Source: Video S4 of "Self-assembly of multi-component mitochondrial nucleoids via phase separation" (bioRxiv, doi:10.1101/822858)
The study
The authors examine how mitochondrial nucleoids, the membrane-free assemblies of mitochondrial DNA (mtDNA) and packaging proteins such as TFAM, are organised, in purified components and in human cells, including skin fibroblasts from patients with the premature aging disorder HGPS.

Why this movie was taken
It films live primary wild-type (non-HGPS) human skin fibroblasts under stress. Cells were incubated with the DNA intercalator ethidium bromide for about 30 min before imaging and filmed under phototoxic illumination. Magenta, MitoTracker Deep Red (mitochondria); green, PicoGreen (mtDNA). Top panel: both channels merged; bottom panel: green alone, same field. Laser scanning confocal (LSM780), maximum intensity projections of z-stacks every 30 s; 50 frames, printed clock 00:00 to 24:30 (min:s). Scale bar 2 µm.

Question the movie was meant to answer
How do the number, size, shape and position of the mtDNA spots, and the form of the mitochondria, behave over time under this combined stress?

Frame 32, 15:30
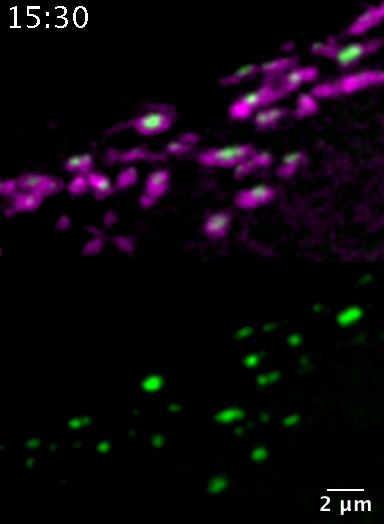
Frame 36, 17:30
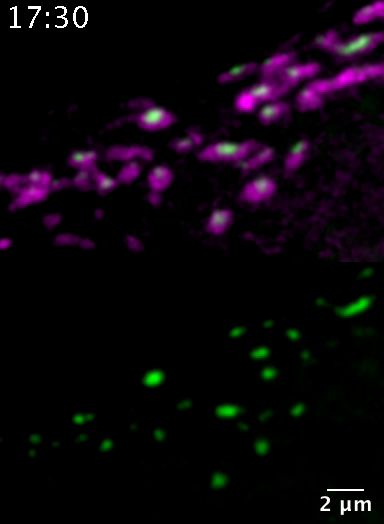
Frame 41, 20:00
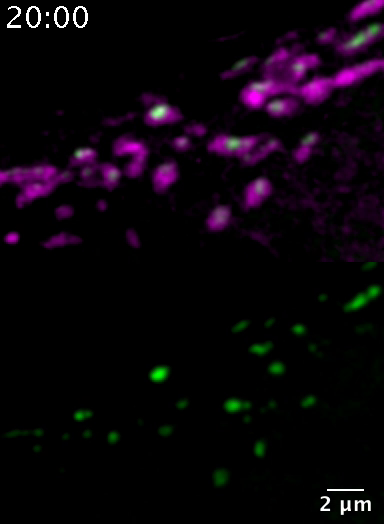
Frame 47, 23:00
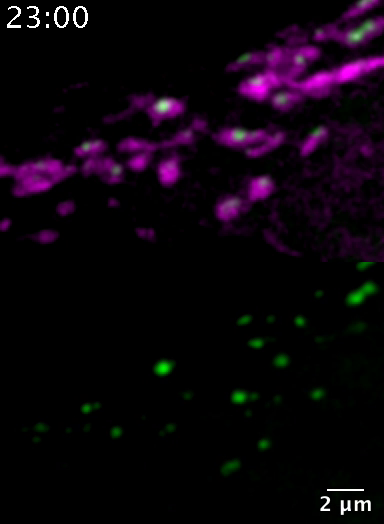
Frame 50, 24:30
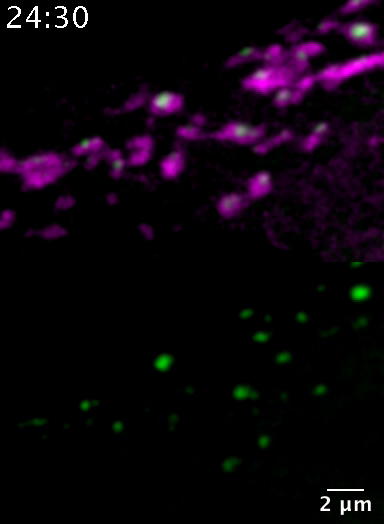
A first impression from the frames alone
A merged nucleoid is drawn out with its mitochondrion for minutes, then snaps back to a compact ovoid in one interval. Seen: the ovoid at 16:00 becomes a curved rod by 17:30, is lobed by 20:00, and is still elongated at 23:30. By 24:30 it is a compact ovoid in a shortened, swollen mitochondrion. The notes report unchanged total PicoGreen with a higher peak at the end. It had also plateaued as a rod and then rounded abruptly near frames 22 to 23. Inference: the organelle wall, not nucleoid viscosity, sets the shape, so recovery time reports release of confinement. Lobes during stretching resemble a confined fluid thread that pearls but does not pinch off.

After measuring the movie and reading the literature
Merged mitochondrial DNA blob stretches, then snaps round
In a stressed human skin cell, one large merged blob of mitochondrial DNA went from an oval to a thin rod within 30 seconds, stayed a rod for about eight minutes and rounded up within the last 30-second interval as its mitochondrion shortened, which suggests, but does not prove, that outside forces help to shape it.

Nucleoids are packets of mitochondrial DNA. The source paper argues that they behave like viscous droplets that fuse under stress. The first reader saw one merged body drawn out and then snap back.

What the claim needs and lacks: no force was measured, order of events cannot be resolved at 30 s, and frame-to-frame changes of nucleoid and mitochondrion do not correlate. The cause is therefore inferred.

What is seen: one nucleoid lengthened from 24 to 36 px between 16:00 and 16:30, crept to 43 px (2.3 µm), was shortening by 23:00, and went from 35 to 20 px between 24:00 and 24:30, with aspect ratio falling from 2.8 to 1.3 and PicoGreen constant to about 1%. It also rounded abruptly at 10:30 to 11:00, but about two minutes after a fusion, so that event may just complete the fusion. All steps survive four thresholds, signal elsewhere is steady, and the other large nucleoid in the field never steps by more than 3.8 px. The stretch begins as abruptly as it ends; 'drawn out for minutes' describes mostly how long the rod is held.

The mitochondrion changes in the same interval at 2 of 2 roundings, swelling at the first and shortening at the second, but at 0 of 1 abrupt elongations. The rod is at the resolution limit inside a mitochondrion about twice as wide in the image, so the wall is not shown to be the mould. Elongation without added signal cannot come from surface tension. Rounding within 30 s is faster than the paper's 80 s/µm for TFAM droplets would give, though material in cells may differ. I favour axial pulling or attachment followed by release, at about 50%.

A full cycle appears in 1 of 4 other movies opened: in S2, without ethidium bromide, a nucleoid stretches along a thin tubule and re-rounds, though it is saturated and its signal rises during the stretch. S3 elongates only; S10 and S1 do not show the cycle by eye. That is 2 of 4 tracked large nucleoids. Pearling of a confined thread is not established.

In the parts read, including Figures 1 and 4, the paper uses Video S4 only for fusion and calls nucleoid size and shape intrinsic. The nearest paper opened shows tubules transporting nucleoids; what is left as new is reversible stretching of one merged nucleoid.

A decisive test is 1 s volumetric imaging with and without microtubules. Rounding before any organelle change would refute the explanation.

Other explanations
1. Lateral confinement by the organelle wall (first reader's version), about 15%. For: rounding with swelling at 22-23; slight lengthening (21.9 to 25.7 px) with thinning (23.5 to 16 px) at 26-27. Against: rod FWHM 8.5 px in a mitochondrion of 15-21 px, and elongation at 33-34 without narrowing. Unseen cristae could still confine it.

2. Surface tension or coalescence of the nucleoid alone, about 15%. For: constant signal and round endpoint; the first rounding follows a fusion by about 2 min; the paper's fused droplets end at aspect ratio 1.36. Against: cannot explain elongation at 33-34, nor an 8 min rod that then rounds in one interval. It may be the restoring force after release.

3. Two touching nucleoids parting and re-merging, about 12%. For: lobes in frames 40-49; live nucleoids attach and detach often. Against: the rod is a continuous band in frames 34-38.

4. Rotation out of plane in a projection, about 5%. For: peak rises; the in-plane axis also turns about 20 degrees at 49-50. Against: FWHM width grows 8.5 to 11 px and the projected sum does not drop. No z-stacks to exclude it fully.

5. Focus jump, clipping or splicing, about 3%. Against: steady signal elsewhere and threshold tests; the last rounding is unclipped.

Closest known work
Nearest opened: PMC7478960 (passages): KIF5B-driven mitochondrial tubules carry nucleoids, with motion not fully coupled to the tubule. Same: tubule pulling moves nucleoids. Left as new: reversible stretching and rounding of one merged nucleoid, seen in 2 nucleoids.

PMC5595809 (passages): nucleoids attach and detach often in HeLa cells. Same: reversible assemblies. Differs: contact between spots, not shape of one body.

PMC13627768 (passages): review of mitochondrial pearling and nucleoid redistribution. Same: organelle shape reorganises nucleoids. Differs: spacing, not shape.

Not opened, abstracts only: PMC7993880 (discrete nucleoids in swollen A549 mitochondria), PMC8610998 (fission regulates nucleoid distribution), PMC10191439 (stress granules need an elastic term).

Six title-and-abstract searches cannot exclude a report inside a paper's body or movies.

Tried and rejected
Frame-to-frame coupling of nucleoid and mitochondrion: none (rho -0.001 to -0.10). Lagged correlations from -0.33 to 0.36 have no clear peak. A moment-based volume estimate was dropped after small spots measured 8.3 px FWHM; a rough 40%-of-peak volume index changes +10%, -14% and -12% at the three steps, so conserved volume is only approximate. Whole-component mitochondrial segmentation merged with neighbours (for example frame 33) and was replaced by local profiles. The first profile script failed. Half-maximum length was unreliable on the lobed rod. The mitochondrial signal under bright green carries a compression pattern, which limits width measurements there.

